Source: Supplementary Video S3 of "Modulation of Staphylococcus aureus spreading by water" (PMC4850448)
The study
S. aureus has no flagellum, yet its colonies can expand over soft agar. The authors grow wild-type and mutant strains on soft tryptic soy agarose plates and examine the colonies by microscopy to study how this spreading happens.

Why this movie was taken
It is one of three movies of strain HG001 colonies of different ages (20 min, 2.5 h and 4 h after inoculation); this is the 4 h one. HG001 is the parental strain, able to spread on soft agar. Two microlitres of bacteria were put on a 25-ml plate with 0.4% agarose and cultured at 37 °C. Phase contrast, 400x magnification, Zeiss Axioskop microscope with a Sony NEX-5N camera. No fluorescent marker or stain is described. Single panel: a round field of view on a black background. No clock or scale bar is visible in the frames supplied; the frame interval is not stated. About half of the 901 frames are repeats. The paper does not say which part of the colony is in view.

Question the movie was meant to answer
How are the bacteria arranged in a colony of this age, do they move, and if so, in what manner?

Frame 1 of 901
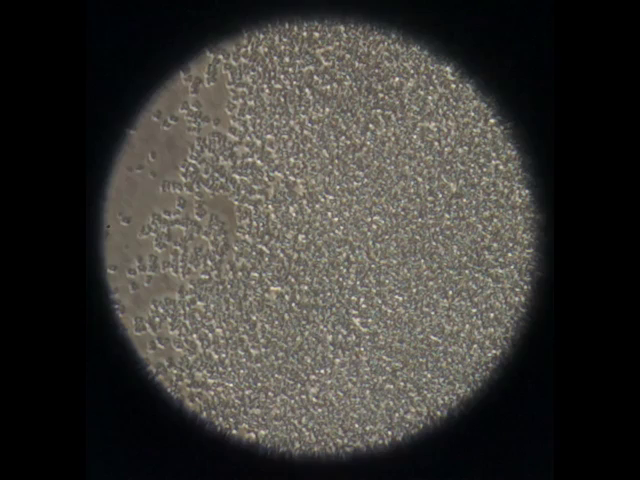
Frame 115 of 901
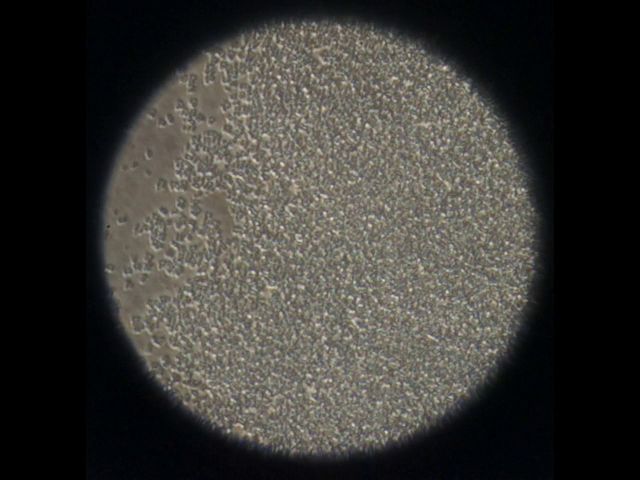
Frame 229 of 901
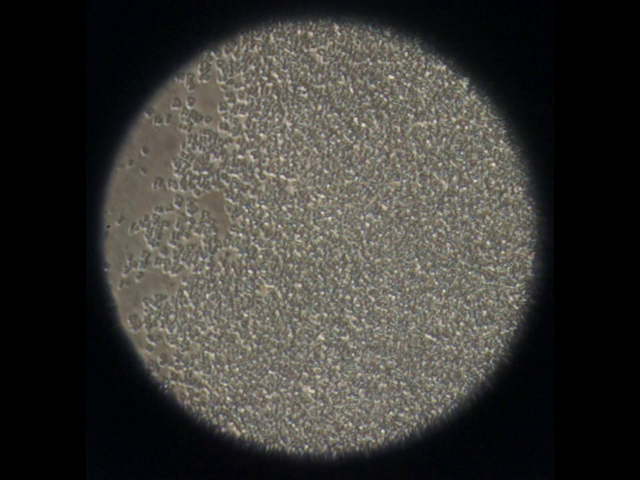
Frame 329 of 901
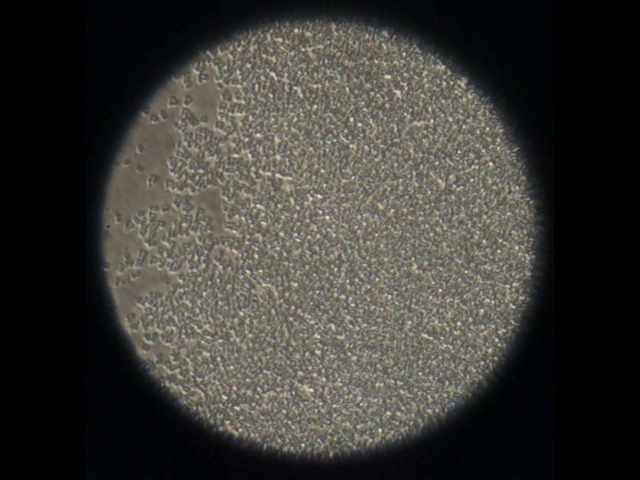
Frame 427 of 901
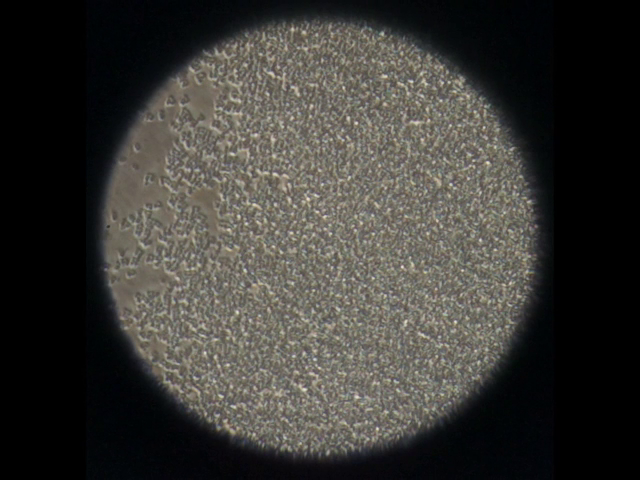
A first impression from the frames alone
A crescent-shaped hole becomes compact while keeping roughly the same area, as a void in a two-dimensional liquid would. The frames show a curved pocket with a long narrow tail at frame 1. It shortens through frames 329-621 and is a compact, nearly triangular to heart-shaped opening by frames 723-901. The notes judged its area roughly unchanged, so the cells around it rearranged without simply filling it. Growth alone should shrink the hole, and rigid transport should preserve its shape. Inference: cell-cell attachment or capillary attraction in the surface film may give the cell layer an effective line tension that shortens the hole's border. This would make the 4 h colony a cohesive, slowly flowing raft rather than a suspension or a solid. Uneven shear or compression along the tail could also do it.

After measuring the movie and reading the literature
A gap among drifting bacteria becomes more compact
In a 4-hour Staphylococcus aureus colony, one curved, cell-free gap became compact while losing about a tenth or less of its area, so cells at its rim probably rearranged; what drove this is untested.

No mutant, clock or large set of gaps is available, so the cause of this change is untested. What follows is about one gap in one movie.

The sheet of packed cocci has cell-free gaps at its left side. One starts as a crescent with a lower tail and ends as a compact, notched opening. At six texture thresholds its area falls by 4-11%, its border by 13-18%, and its axis ratio from about 2.4 to 1.4. Shrinking in proportion would have cost 24-33% of the area. The first reader's description therefore holds for this gap, 1 of 1. Of two enclosed gaps that could be followed to the end, both became more compact, but only 1 of 2 kept its area; the other lost about 37%.

The whole sheet drifts about 27 px left and 10 px up, which cannot change shape. Average strain of the surrounding cells predicts a slightly longer gap. Carrying the first outline with the finest velocity map gives an axis ratio of 2.2, against 1.34 observed; 300 copies elsewhere never went below 1.81. I infer cell-scale moves at the rim. A narrow shear along the tail, too fine for the map, is not excluded.

The tension reading fares worse. The gap kept its elongation for about 400 frames, when a tension should have acted most. Its border fell, rose again at frames 401-450, and ended no lower than at frames 201-250. A notch remains. By eye, an opening below flattens to a slit and a groove by the lower-left gap lengthens. Small gaps show no trend. In the 20-minute colony, border length falls 4-7%, but bare area falls about 4.5% too, so this is no clear sign of cohesion. Chance jostling that closes thin tails first explains much of this without any tension.

Growth is a weak contrast, because the frame interval is unknown. Isolated cells in the bare zone drift left as well, 17-32 px against 25-30 px for the sheet, so some of the common drift may be plate or stage movement rather than flow.

The paper and its supplement report only dense packing and a common direction; Figs 4 and 5 do not resolve gaps. The nearest opened result is liquid-like merging of Neisseria microcolonies, followed by slime-bound S. aureus comet heads. A limited search found no report of gap relaxation in staphylococci. The shape change is real; a line tension is a minority reading.

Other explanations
1) Uneven shear or compression below the resolution of the velocity map: about 25%. For: local advection moves the axis ratio the right way (2.5 to 2.2) and flow near the left side is uneven. Against: surrounding strain has the wrong sign; no null copy reached 1.34. Not excluded, since the windows are wider than the tail.
2) Chance jostling that closes thin tails first, with no tension: about 25%, a form of the best reading. For: one clean gap, late onset, perimeter rising and falling, other openings lengthening. Against: area nearly kept in A; B compacts too.
3) Growth as the cause: about 5%. Area is nearly kept. The frame interval is not stated; if the movie is real time, growth would be negligible, so growth is a weak contrast.
4) Focus, threshold or drift artefact in the shape change: under 5%; six thresholds agree on start and end, and drift cannot change shape.
5) Cells entering from another depth: about 10%; one focal plane cannot exclude it.
Percentages overlap.

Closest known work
Nearest opened: PMC6224386 (selected passages): Neisseria microcolonies merge and relax with a liquid-like envelope, driven by pili. Same: bacterial groups changing shape like a fluid. Different: solid clusters, active pili, another genus, no gaps. PMC4683532 (selected passages): S. aureus comet heads held together by slime; same species and cohesion, but moving clusters. PMC11323471 (selected passages): staphylococcal passive spreading and dendrites; no gaps in those passages. PMC4850448 (source, opened): same movie, common drift only. PMC10783106 and PMC4616241 (search abstracts only): colony-scale viscosity, cohesion and water surface tension in B. subtilis. Left as new: only the description of one gap becoming compact at nearly kept area in a sheet of non-flagellated cocci.

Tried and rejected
The lower-left gap could not be tracked: it merges with the margin early and the track jumped to another gap cut by the field edge (area 780 to 194 px); not used. B's strain prediction started from a mask merged with the margin (8,496 px); not used. Hole tracking in S1 switched between holes. Bare area in a fixed box around A falls from 8.0% to 2.7%, but denser sheet drifts into the box. My first report read the S1 border loss as compaction; bare area falls with it, so I withdraw that. It also gave only first and last perimeters for A; the mid-movie rise is now stated. No physical speed or tension is given, as time and length scales were not calibrated.

